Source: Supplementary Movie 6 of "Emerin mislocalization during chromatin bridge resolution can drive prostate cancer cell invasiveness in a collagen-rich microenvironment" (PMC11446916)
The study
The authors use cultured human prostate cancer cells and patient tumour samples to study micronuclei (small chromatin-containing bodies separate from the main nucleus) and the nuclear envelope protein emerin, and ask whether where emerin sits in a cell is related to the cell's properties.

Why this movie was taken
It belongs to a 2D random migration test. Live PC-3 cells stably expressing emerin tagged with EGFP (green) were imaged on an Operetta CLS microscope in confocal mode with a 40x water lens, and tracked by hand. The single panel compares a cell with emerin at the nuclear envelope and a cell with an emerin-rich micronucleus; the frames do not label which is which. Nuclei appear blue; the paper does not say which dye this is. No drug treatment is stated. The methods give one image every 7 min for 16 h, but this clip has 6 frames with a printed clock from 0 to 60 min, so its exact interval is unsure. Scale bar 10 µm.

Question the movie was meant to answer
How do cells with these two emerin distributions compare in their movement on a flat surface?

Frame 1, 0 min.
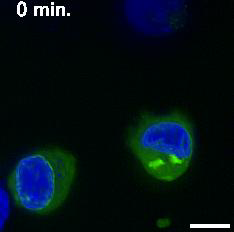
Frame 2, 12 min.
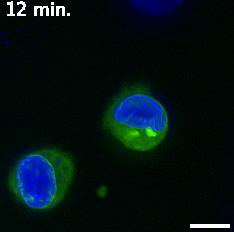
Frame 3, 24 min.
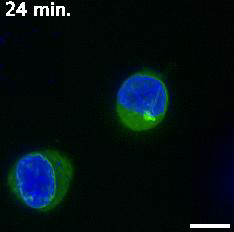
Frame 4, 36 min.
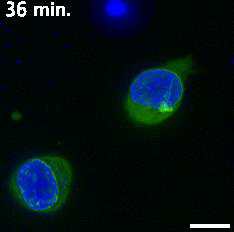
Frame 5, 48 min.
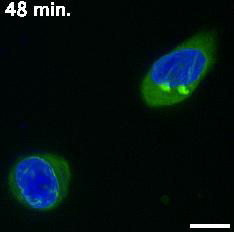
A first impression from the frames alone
Envelope lines persist through nuclear spreading and lie oblique to the stretch axis, so they do not behave like ordinary slack wrinkles. Seen: one or more lines lie near the brighter patch from the start, remain when the nucleus fills out at 24-36 min, and are clearest at 48-60 min, when a second line leads toward the other patch. In the elongated nucleus the lines run roughly 40° off its long axis. Established: slack wrinkles should smooth when an envelope is stretched, and tension wrinkles tend to align with the stretch. Inference: these may be deep grooves or nucleoplasmic-reticulum-like invaginations, perhaps holding a microtubule or actin bundle, with each patch at the groove mouth. The patch could then be envelope membrane gathered where a cable pulls, and not a separate micronucleus.

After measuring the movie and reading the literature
Ordinary nuclear folds persist in a crawling cell
One crawling prostate cancer cell keeps a crease-like line across its nucleus for about an hour beside a bright emerin patch, but similar lines occur away from such patches, and the movie cannot show that the crease is deep or pulled by a cable.

What cannot be tested comes first: the movie has no z-stack, no lamin or cytoskeleton label, no drug treatment and only one nucleus of each kind. Depth, cables and any physical join to the patch are untested.

What is seen is a real emerin line in one moving nucleus. A free search finds its strongest straight ridge at nearly the same nuclear position in 5 of 6 frames; at 12 min it is barely above background. It is clearest at 48-60 min. A second line is convincing, and meets a patch, in 1 of 6 frames. "Persists from the start" therefore holds for the main line only.

The angle needs correction. The main line is 76-89° off the long axis at first, then about 50-55°; only the second line is 32-41°. Most of the change is the long axis swinging round.

The argument against slack wrinkles does not follow. Projected area grows about 15-18% and then stays flat while the nucleus elongates, so stretch of the envelope is not shown. Excess envelope is thought to be stored in folds that vanish only in fully spread cells, and wrinkles can be long-lived under sustained confinement. Against my reading, line contrast rises late as the nucleus elongates, and at 48-60 min it exceeds any comparable long ridge in the still cell; a change in focus could explain the first.

Nor is a special link to the patches established. The main line points to a patch in 6 of 6 frames, but equally steep random segments do so in 21-69% of placements, and six views of one line are not six tests. The still cell has ridges too, mostly shorter and nearer its edge. Movie 4 has an internal line away from its patch, and Movie 5 has internal structures both beside and away from its micronucleus. The paper's stills show internal envelope lines with either micronucleus type, and lamin B1 invaginations in one neighbouring nucleus with no bright emerin body in view. Frequencies were not counted.

Whether this cell's patch is a micronucleus is not tested. In other cells the authors found distorted envelope with attached DNA, and emerin exchange between such bodies and the envelope.

An ordinary fold or invagination is about 80% likely. The same frames are Fig. 4f, used for migration only. Its 20 µm bar conflicts with the movie's 10 µm, so sizes are uncertain twofold.

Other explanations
1. Deep tubular or sheet-like invagination (nucleoplasmic reticulum), patch unrelated: ~12%. For: long straight line with a companion in f3-4; lamin-positive invaginations exist in this cell line. Against or open: depth untested, no usable DNA gap. It grades into the favoured reading.
2. Cable-bearing groove with the patch as envelope gathered at its mouth (first reader): ~5%. For: main line meets a patch in 6 of 6 frames; the authors' iFRAP (23 and 15 bleached cells) shows emerin exchange between envelope and emerin-rich bodies, though they suggest it resembles vesicle traffic more than diffusion, and exchange does not show a groove. Against: a steep segment meets a patch by chance 21-69% of the time, so one aligned line is weak; the second line does so in 1 of 6 frames; internal lines occur away from bright bodies and in a nucleus without one in view. STED, CLEM and immunogold on other cells show such bodies as distorted envelope with attached chromatin. No cytoskeleton label.
3. Scar or tether from a chromatin bridge joining nucleus and patch: ~2%. For: emerin-rich micronucleus formation accounts for 34.88% of 43 divisions imaged after ICRF-193 (Fig. 3b). Against: no bridge or DNA connection seen here.
4. Compression, display or overlying-membrane artefact: ~1%. The line recurs at one nuclear position and faint streaking shows in the published Fig. 4f.

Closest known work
Nearest: PMC13650492 (opened at passages). Live lamin B1 imaging of nuclear wrinkles that come and go at low density and last longer under sustained confinement; some coincide with actin or microtubules, others do not. Same: persistent envelope folds and the cable question. Differs: MCF10A and RPE1 cells, no emerin-rich bodies.
PMC11446916 (source, opened): same cells and sequence, internal envelope lines in stills; no time course of the lines.
PMC10308086 (opened at passages): excess lamina area stored as folds and wrinkles that vanish only in fully spread cells; model and fibroblasts.
PMC9243388 (opened at passages): review separating nuclear folds from tubular nucleoplasmic reticulum; some muscle nuclei kept their folds after isolation.
Left as new: one emerin-marked fold followed for an hour in one migrating PC-3 cell beside an emerin patch.
Search abstracts only, not opened: PMC5349585 (emerin and nuclear invagination), PMC12528419 (nuclear tension from chromatin bridges), PMC12910434 (wrinkles and drop model).

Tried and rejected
Blue-channel gap as a depth test: rejected, since compressed chroma is not independent of green. Pure-strain prediction of line angle: errors of 0-15° are as large as the changes and rigid rotation is ignored. 6.5 µm segment search: misses the mover's line in f1-4 because the eroded mask excludes it. Fitted second line: on a step edge in f1-2 and near background in f3, so no persistence is claimed. Line-to-patch alignment as evidence of a link: run against random segments and found weak, since chance hits are common and the frames are not independent. Movies 1-3 as quantitative controls: colour-coded display and small nuclei made line detection unreliable.

